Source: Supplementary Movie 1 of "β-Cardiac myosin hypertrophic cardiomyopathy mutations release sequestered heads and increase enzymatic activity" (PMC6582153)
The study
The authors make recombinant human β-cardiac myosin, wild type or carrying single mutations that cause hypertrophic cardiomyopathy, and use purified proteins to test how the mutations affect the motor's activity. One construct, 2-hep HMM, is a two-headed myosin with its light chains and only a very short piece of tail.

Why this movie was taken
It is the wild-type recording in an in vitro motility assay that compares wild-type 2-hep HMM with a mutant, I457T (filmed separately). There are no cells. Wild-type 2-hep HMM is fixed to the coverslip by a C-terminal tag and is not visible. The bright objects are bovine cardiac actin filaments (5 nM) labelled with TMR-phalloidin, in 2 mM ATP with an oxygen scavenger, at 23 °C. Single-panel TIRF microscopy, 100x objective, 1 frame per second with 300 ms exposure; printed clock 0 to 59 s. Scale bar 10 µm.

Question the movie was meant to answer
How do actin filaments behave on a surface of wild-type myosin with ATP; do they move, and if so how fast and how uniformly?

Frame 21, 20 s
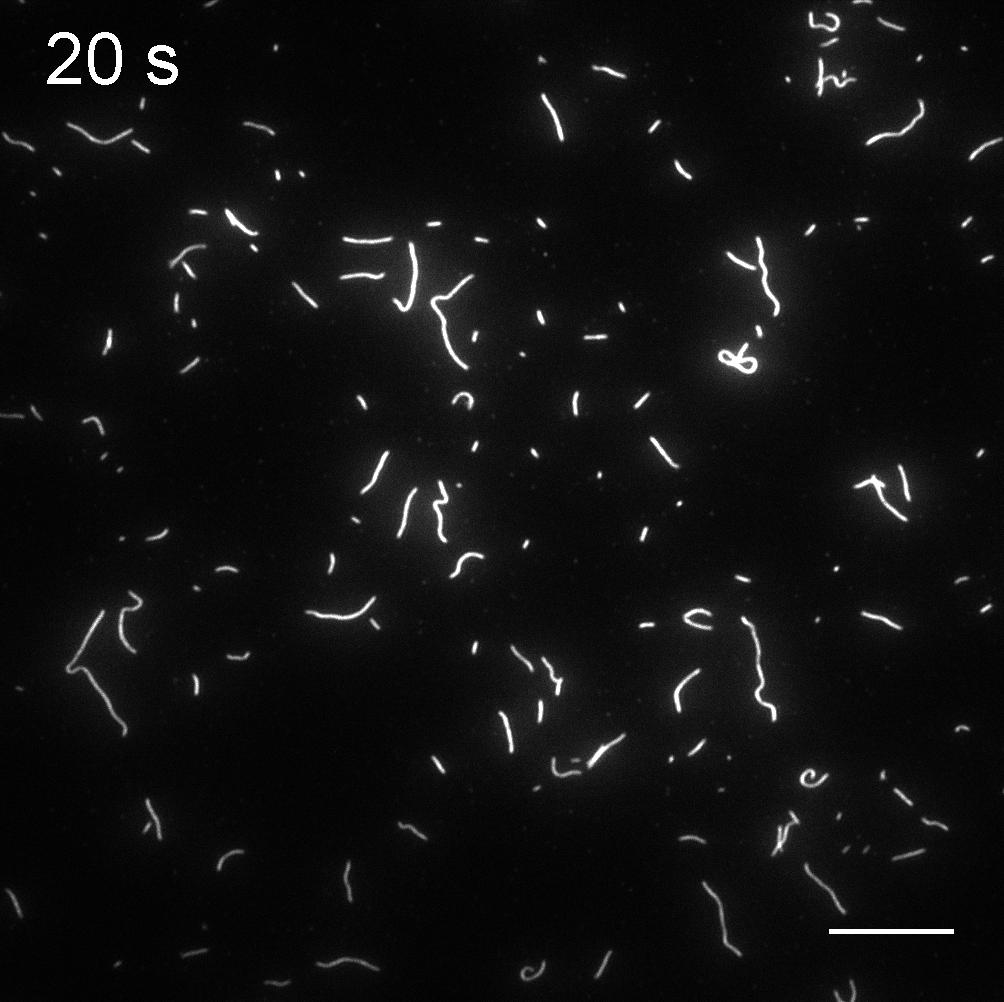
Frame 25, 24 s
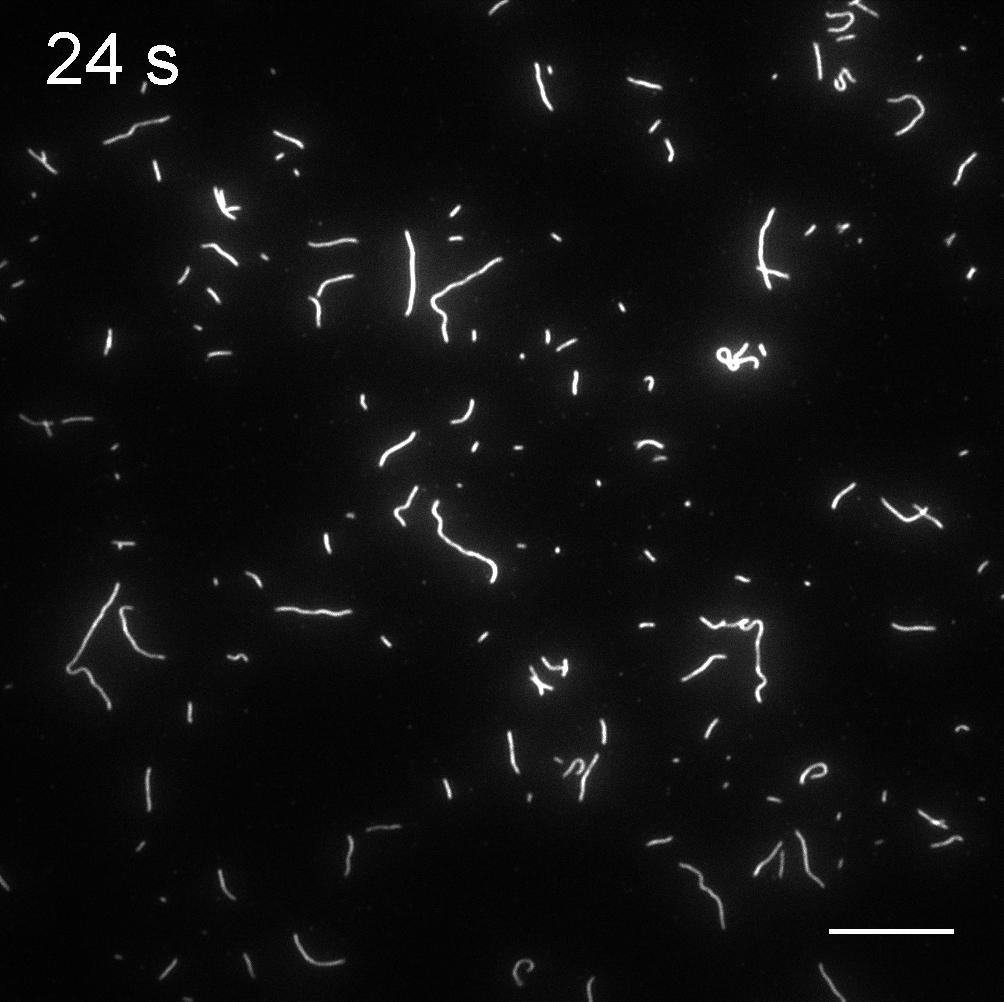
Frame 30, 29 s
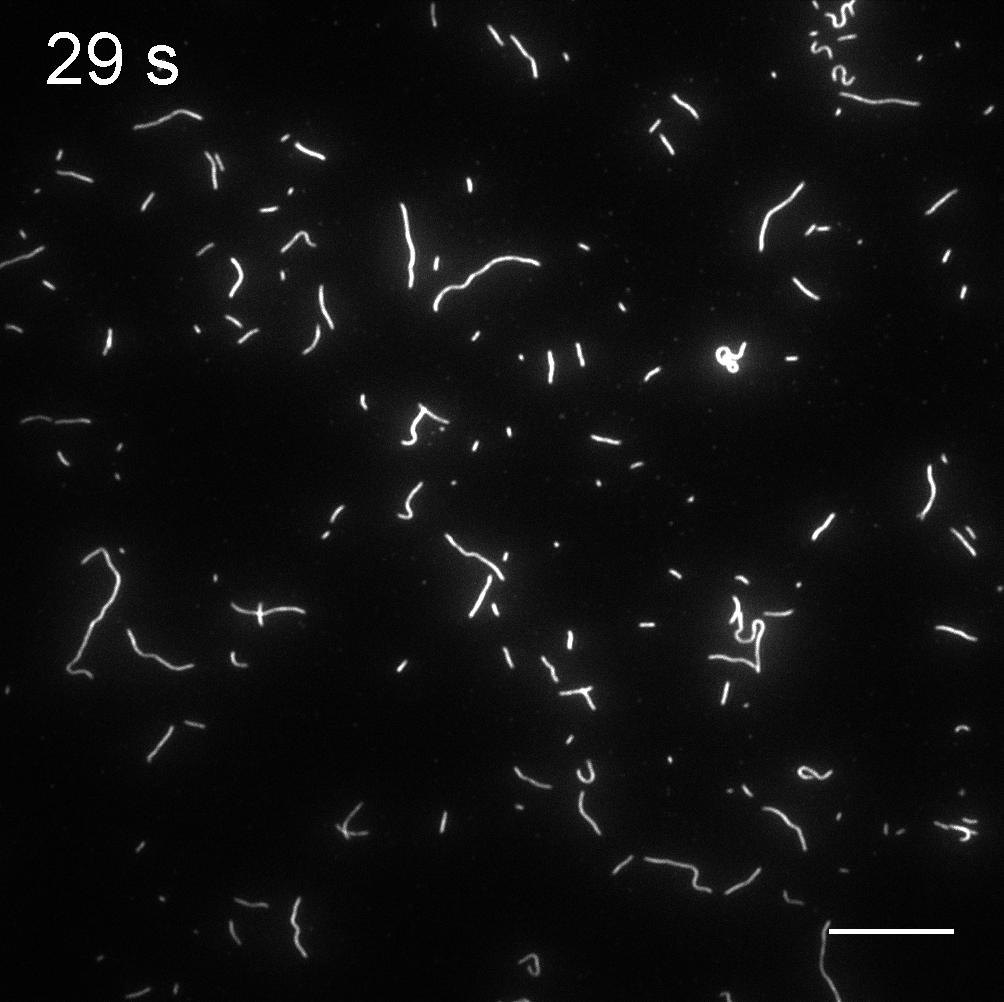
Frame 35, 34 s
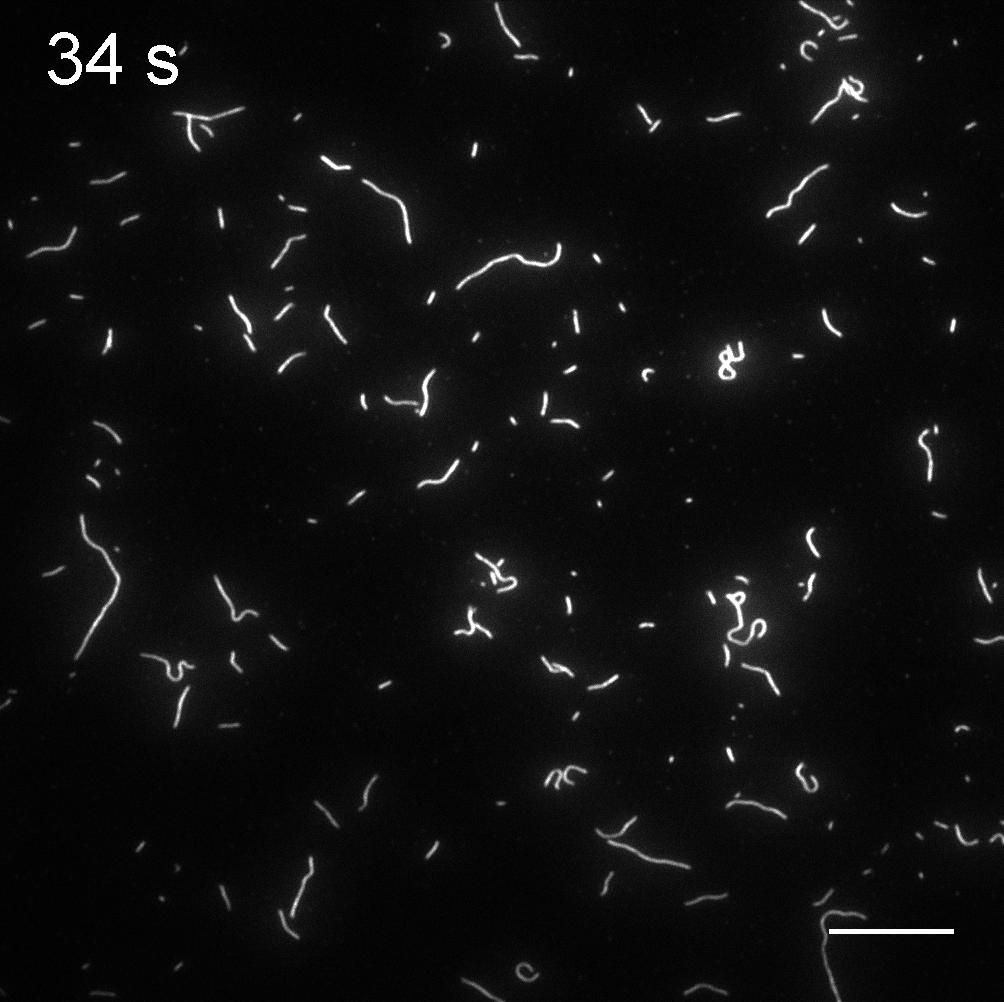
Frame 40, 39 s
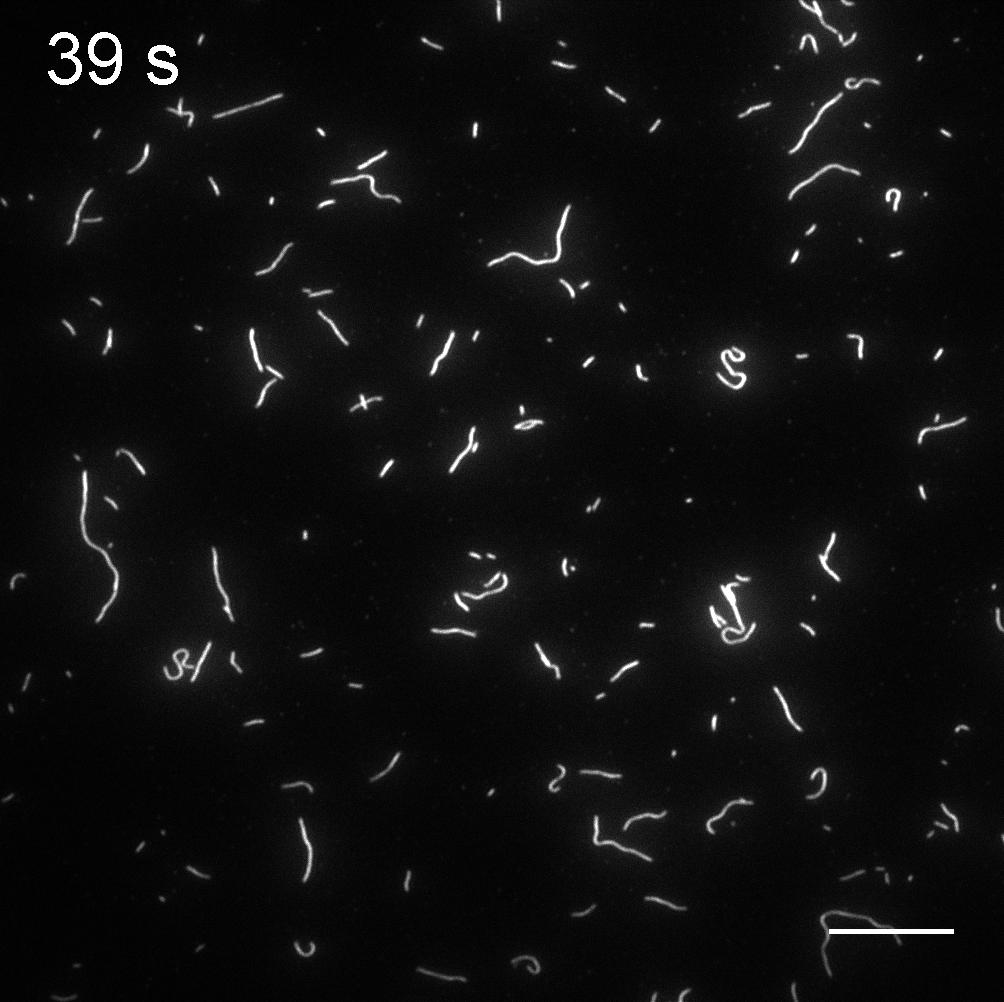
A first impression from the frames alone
Both pieces of the broken filament glide the same way, and the short piece is slower: a polarity test of severing and a matched length test. Seen: after the bend and break at 23-24 s, the larger piece (about 2.3 µm) and the smaller one (just under 1 µm) both leave on the same leftward heading. By eye from 25 to 32 s the larger covers about 4.6 µm (0.65 µm/s) and the smaller about 3.3 µm (roughly 0.45-0.5 µm/s). Known: fragments of one filament share polarity, so fixed motors should drive them the same way; the same test rejected other apparent breaks in this movie. Inference: this strengthens severing, and since both pieces have the same preparation, polarity and neighbourhood, the lag of the short one supports too few engaged heads rather than different actin or a different surface patch. The larger piece also regains full speed at once, so the 12 s hold left no lasting defect in it.

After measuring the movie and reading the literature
Broken actin filament: short piece glides slower
In one event, an actin filament stuck for about 15 s on a myosin-coated surface buckles and snaps, both pieces glide off led by the end that faced the parent's front, and the roughly 1 µm piece averages about two-thirds the speed of the roughly 2 µm piece, which is the usual speed for filaments that short in this movie.

What could not be tested comes first. Head number is invisible, no second pair of gliding daughters was found, and one pair cannot separate filament length from surface patch. The cause of the lag is therefore inferred.

Actin filaments have a direction, and surface-fixed myosin drives each towards the same end. If a gliding filament snaps, both pieces must go the same way. The reader saw this once and noted that the short piece lagged.

The event is real. A filament of about 3 µm glides up and left at 0.50-0.75 µm/s, then its leading tip stays within about a pixel from frame 7 to 22 while the tail wags. In frame 23 the front kinks, in frame 24 a sharp bend with a thin gap appears, and from frame 25 there are two pieces. Their areas (269+98, then 227+84 px) bracket the parent's 331-350; no similar filament was nearby and no doubled segment hid one. One measurement is against this: summed intensity falls 15-25% in frames 26-28. In 2 of 2 pieces the end that faced the parent's front leads. Headings are similar, about 29 degrees apart.

The large piece moves at 0.70 µm/s, so it recovers at once. The short one averages 0.46: 0.34 in the first four seconds, then 0.55.

Across the field, 16 moving tracks of the short piece's size have median 0.44 µm/s and 29 of the large piece's size 0.575 (difference CI 0.07-0.17); still shorter ones are slower. The short piece is thus ordinary for its length, while its partner is unusually fast. Against a strong reading: the correlation is weak in WT and absent in I457T, and in 25% of random pairs the short filament is as fast or faster; 15% differ as much as this pair. Too few engaged heads is plausible, not shown. The paths lie at least 1.3 µm apart, so a poorer patch remains possible.

In I457T one filament with a fixed tip beats and breaks, but its stub stays stuck. Four of five other candidates viewed were crossings or near passes.

The source paper's Fig. 7f and Methods report only mean velocities from the top 5%. Elsewhere both halves are established: buckling breakage after the leading tip slows in PMC4995457 and for pinned microtubules in PMC9719553; the length-speed equation in PMC7948409, credited to Uyeda 1990.

Verdict: a correctly seen single example of two known behaviours. Severing with kept polarity holds; the matched length test is suggestive at n=1. Low interest.

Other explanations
1) Separate filament that arrived or lay overlapped: nothing approaches, no doubled segment, areas sum; the intensity drop is the one point in its favour; under 5%. 2) Local surface patch slows the short piece: paths start about 16-20 px (1.3-1.6 µm) apart and diverge. Only one other object gave a gliding track in the patch, dot-sized, 0.30 µm/s, so this is untested; the 0.34-then-0.55 pattern fits it or intermittent engagement; about 20%. 3) Transient damage or drag from the break on the short piece: recovery to 0.55 excludes lasting damage only; about 5%. 4) Chance: 15% of random pairs differ this much; this is compatible with length dependence and shows how little n=1 proves. 5) Artefact: drift is excluded by a tip fixed within about 1 px while neighbours moved; centroid jitter would raise, not lower, the short piece's speed (inference).

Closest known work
Nearest: PMC4995457 (opened at passages): actin on HMM; the leading tip slows, the trailing end continues, a kink forms and the filament breaks by buckling (its Fig. 6). Same kind of event; it uses other myosin and 100 frames/s, and I saw no comparison of two daughters in the passages read. PMC7948409 (opened at passages): HMM-driven fragmentation, and velocity against length fitted with v = vinf(1-(1-f)^(rho d l)), credited to Uyeda 1990. Same length effect, not on two daughters; its control data at one condition lacked a drop at short length, so the effect depends on conditions. PMC9719553 (opened at passages): over 95% of microtubule breaks in kinesin gliding follow pinning of the leading tip and strong bending. PMC8560993 (opened at passages): velocity depends on the number of available heads. PMC3545444 (abstract only): myosin filaments buckle and break actin. PMC12056559 (abstract only): simulated beating of pinned filaments. Left as new: only the side-by-side speed of two daughters, n=1.

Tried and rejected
An automated search for one-to-two splits gave 38 WT and 15 I457T candidates. Five were viewed: three WT and one I457T are touching or crossing filaments, or a filament passing a stuck dot; one I457T case (frames 53-55) is a break near a fixed tip. The rest were not viewed, so breaks were not counted and no rate is claimed. A check failed and was replaced by a check. Heading agreement alone was rejected as strong proof of severing: two unrelated filaments would often agree this roughly, and the pieces differ by 29 degrees. Contour continuity and area carry that claim. The population speeds exclude tracks with 30% or more of their steps under 0.2 µm/s, so they describe moving filaments only; including stopped tracks, the class medians are 0.42 (80-105 px) and 0.54 (both 175-225 and 225-300 px).

